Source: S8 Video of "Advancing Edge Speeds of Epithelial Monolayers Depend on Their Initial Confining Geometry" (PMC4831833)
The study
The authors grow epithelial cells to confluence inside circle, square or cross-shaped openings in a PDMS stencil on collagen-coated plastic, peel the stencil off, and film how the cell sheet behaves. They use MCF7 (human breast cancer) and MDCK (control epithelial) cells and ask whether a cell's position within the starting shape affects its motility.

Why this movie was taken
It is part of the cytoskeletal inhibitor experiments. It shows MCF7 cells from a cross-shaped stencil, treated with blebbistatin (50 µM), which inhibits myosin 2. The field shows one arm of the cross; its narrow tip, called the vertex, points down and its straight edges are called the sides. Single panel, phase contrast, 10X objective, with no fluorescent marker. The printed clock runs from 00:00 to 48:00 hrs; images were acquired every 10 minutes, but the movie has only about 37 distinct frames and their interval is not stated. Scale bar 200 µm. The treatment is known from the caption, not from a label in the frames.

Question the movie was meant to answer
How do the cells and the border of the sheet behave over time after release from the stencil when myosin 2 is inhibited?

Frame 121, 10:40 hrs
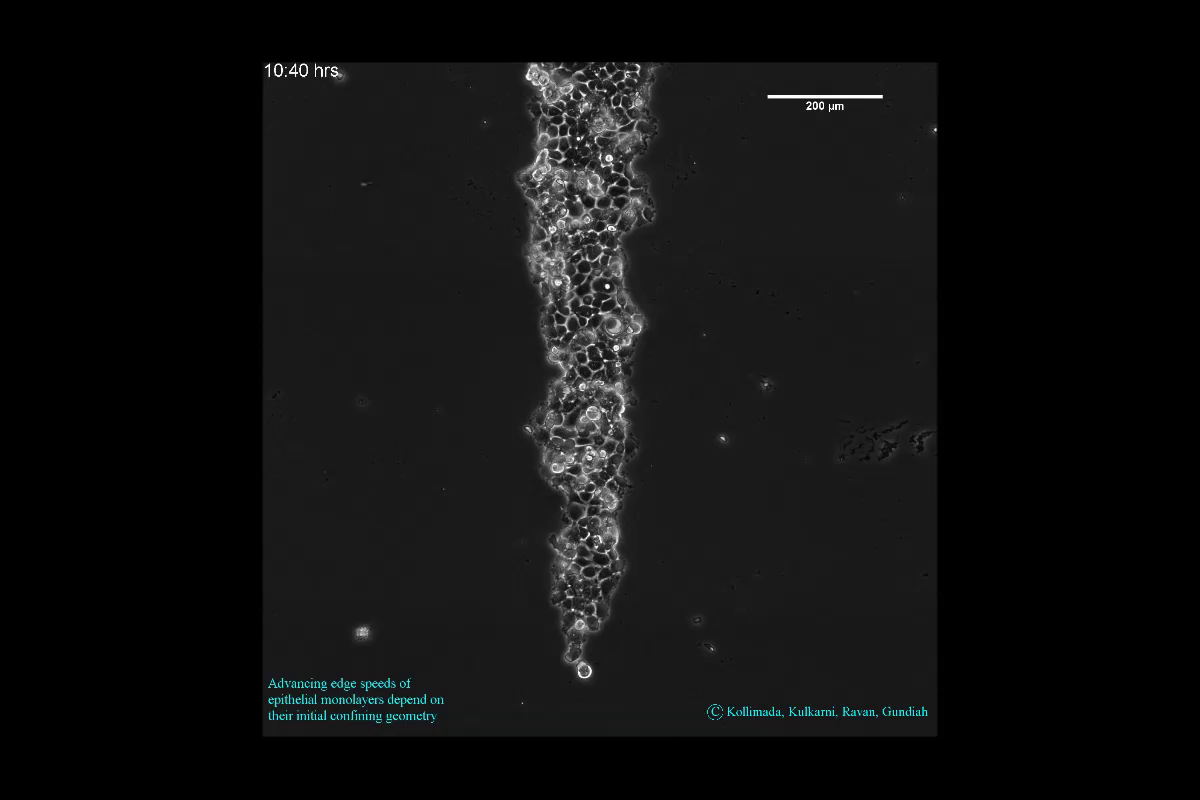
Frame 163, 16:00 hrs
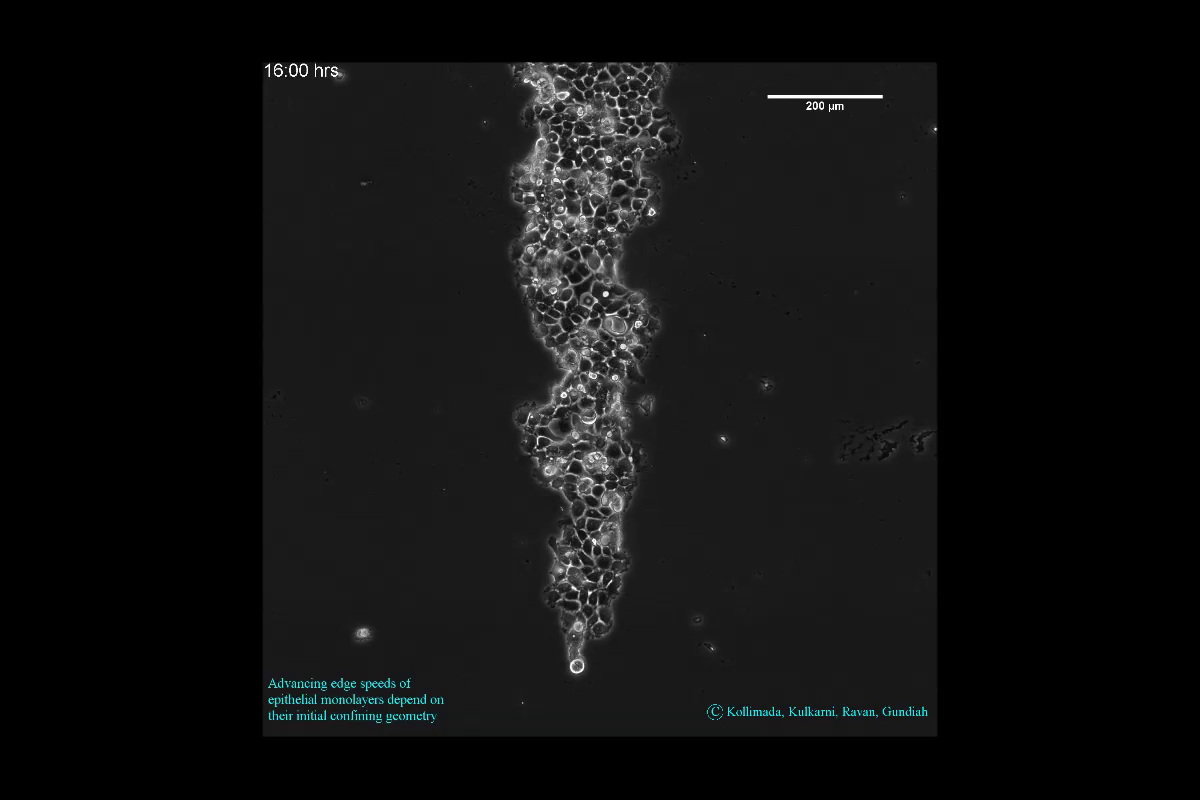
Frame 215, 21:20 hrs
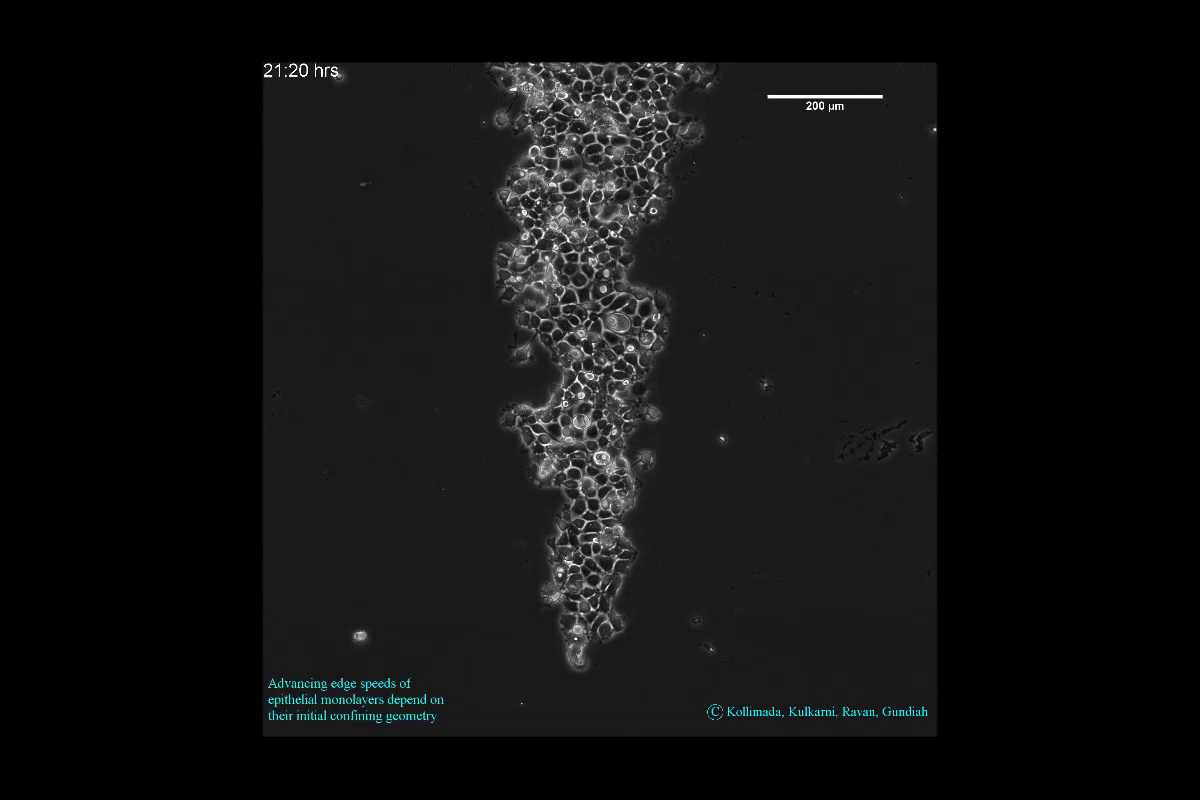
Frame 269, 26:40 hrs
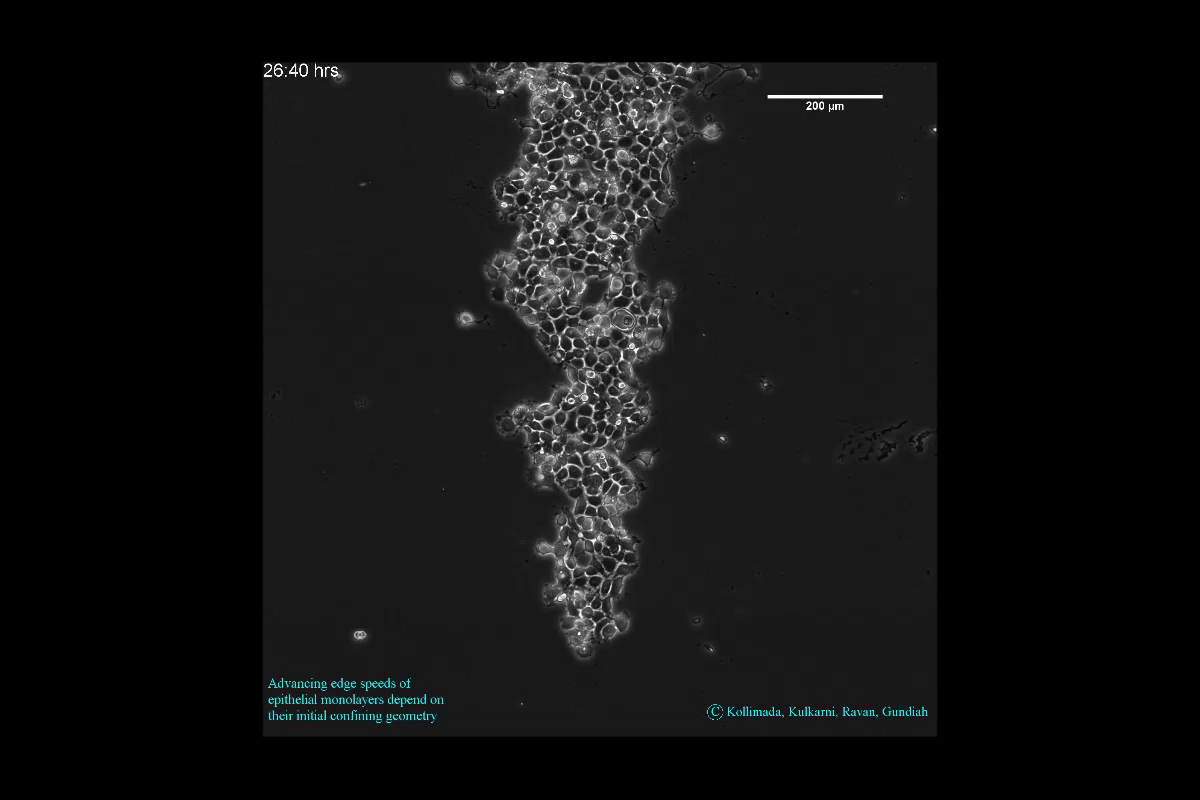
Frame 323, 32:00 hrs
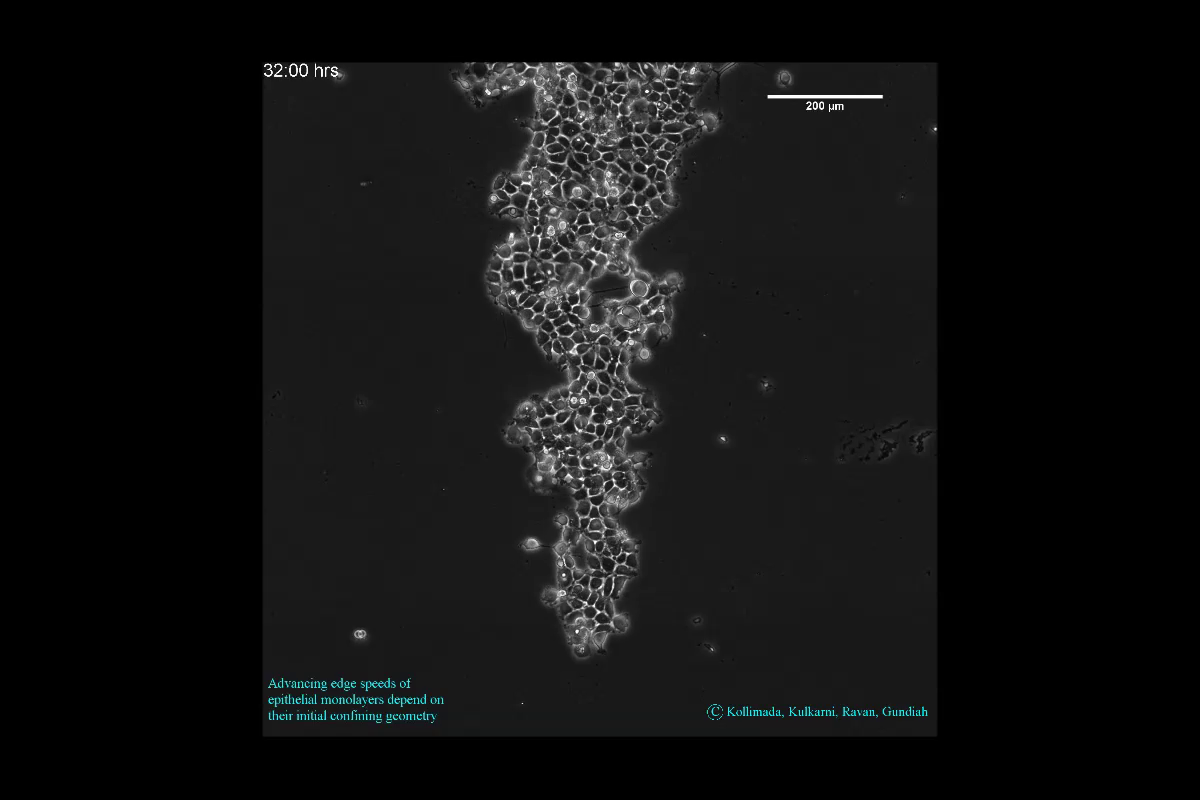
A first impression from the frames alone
Long-lived nested cell body resembling a cell-in-cell structure or a giant vacuolated cell. Seen in frames: a large oval body, roughly 40-45 µm long at its clearest, holds an inner rounded or crescent-shaped compartment by 05:20 to 08:00. It shows an internal dividing line at 16:00 to 18:40 and an enclosed round body at 21:20 to 29:20. It becomes harder to outline, and by 48:00 a smaller bright ring remains at about the same place. The notes do not describe it. Established knowledge: MCF7 cells form cell-in-cell structures by entosis, whose engulfment step depends on Rho/ROCK-driven actomyosin in the inner cell. Inference: a structure begun before treatment could persist and its inner cell degrade slowly with myosin inhibited. A cell that failed cytokinesis or carries a large vacuole would look similar.

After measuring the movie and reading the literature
A breast cancer cell apparently holding other cells
In one myosin-inhibited sheet of breast cancer cells, a single large walled oval body can be followed for about 43 hours while the rounded compartments inside it rearrange and shrink, which looks like, but is not proven to be, one cell with others inside it.

Whether one cell truly encloses another here is untested: the movie has no membrane or nuclear label and one focal plane. What is seen is one body. It is present in 17 of 17 independent images, 2:40 h apart, from 05:20 to 48:00, and is carried outwards with the right edge of the arm.

It begins in a lobed, bright pile of rounded cells. From 05:20 to 10:40 it is a round body with an off-centre dark disc inside a bright crescent; the disc then fades. By 21:20 it is about 43 by 39 µm by eye. Close up, a granular sphere lies in a smooth body inside a double outer line, and at 29:20 there are two smooth halves, the lower holding the granular sphere. From 40:00 the contents are a ring or crescent round a granular core, which shrinks.

As a control I fitted the same outline at 60 random places in each of seven images. The target's contrast was equalled by 0-7 of 60, and its contrast and smoothness together by 0-1 of 60. The control also removed a claim: fitted area does not distinguish it (16 of 60 as large at 21:20). A simpler ring detector did not single it out and lost it in some images.

A cell-in-cell structure whose contents break down fits best, at about 0.6. A ball of touching cells, or a giant vacuolated or multinucleate cell, remains possible.

The first reader's further inference, of a structure begun before treatment and degraded slowly because myosin is inhibited, is not supported. The nest resolves only at 05:20, and there is 1 body in the treated MCF7 movie and 1 similar, smaller one in untreated S3. Two candidates in untreated S5 failed when followed, none was recognised in five frames of blebbistatin MDCK, and S4 cannot be judged.

The source paper does not mention it in the passages read, and neither blebbistatin figure, 12 or 14, can be matched to it. The nearest paper, PMC5624876, already filmed 13 such structures in adherent MCF7, with one to four inner cells and a last stage over 24 h. Inner cells are said to be able to divide inside a host. What is left is a single, several-compartment example under blebbistatin. Nuclear and membrane labels in confocal stacks, with nests counted in treated and untreated arms, would settle it.

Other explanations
1. A compact ball of two or three cells in or on the sheet with no true engulfment, about 0.22. For: it comes from a pile of rounded cells, and the halves at 29:20-34:40 look like two touching cells. Against: the common smooth outer line, double at 24:00-29:20, and a granular body held in a larger smooth body.
2. One giant cell with a large vacuole or intracellular lumen, or a cell that failed cytokinesis, about 0.16. For: blebbistatin blocks cytokinesis (established knowledge); Fig 14A shows large or lobed nuclei in the treated sheet; the disc at 05:20-10:40 looks vacuole-like. Against: two smooth halves with a cleft plus a third granular body are hard to make from one vacuole.
3. Optical or compression artefact, below 0.02. It is in 17 of 17 independent images with neighbouring cells in focus, and moves with the tissue.

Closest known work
Nearest: PMC5624876 (opened), entosis in adherent A431 and MCF7, with phase contrast and an 80 h time-lapse of 13 MCF7 entotic cells (9 degraded the inner cell, 4 inner cells left). Same: cell line, adherent culture, phase appearance, one to four inner cells, granular remnant, long last stage. In A431, cytochalasin B stopped new entry, and by 48 h only degraded inner cells remained. Left as new: one unlabelled example under blebbistatin with smooth halves still visible about 30 h in; no blebbistatin appears in the passages read.
PMC5505699 (opened by passages): mitosis drives entosis in adherent MCF7; blebbistatin was used for 4 h on Cdc42-depleted 16HBE cells, for mitotic shape.
PMC12524069 (opened by passages): MCF7 control entotic index 5.4 ± 1.8%; cites earlier MCF7 work in which blebbistatin acts on the inner cell.
PMC7026421 (opened by passages): internalised cells can escape, or divide within the host vacuole.
PMC7587381 (not opened; title and opening only): drug-induced vacuoles in MCF7, the vacuole rival.

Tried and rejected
Exceptional size: dropped, because contour fits at random sheet positions are often as large (16 of 60 at 21:20).
A single-frame ring detector for counting nests: responds to any round bright cell and lost the target at 26:40 and 48:00, so no counts from it are used.
A diameter between the darkest outer points: locked on to neighbouring cells.
Other nest candidates: the round cell at (640,290) in S8 appears beside the gap by 26:40 as a plain sphere and is not seen from 40:00; bodies at (582,420) and (602,457) in S8 are crescent-like or granular but short-lived or unclear. The ring at (657,615) in S5 is a loose rounded cell overrun by the sheet. The ring in a large cell at (510,368) in S5 is seen at 32:00 only.

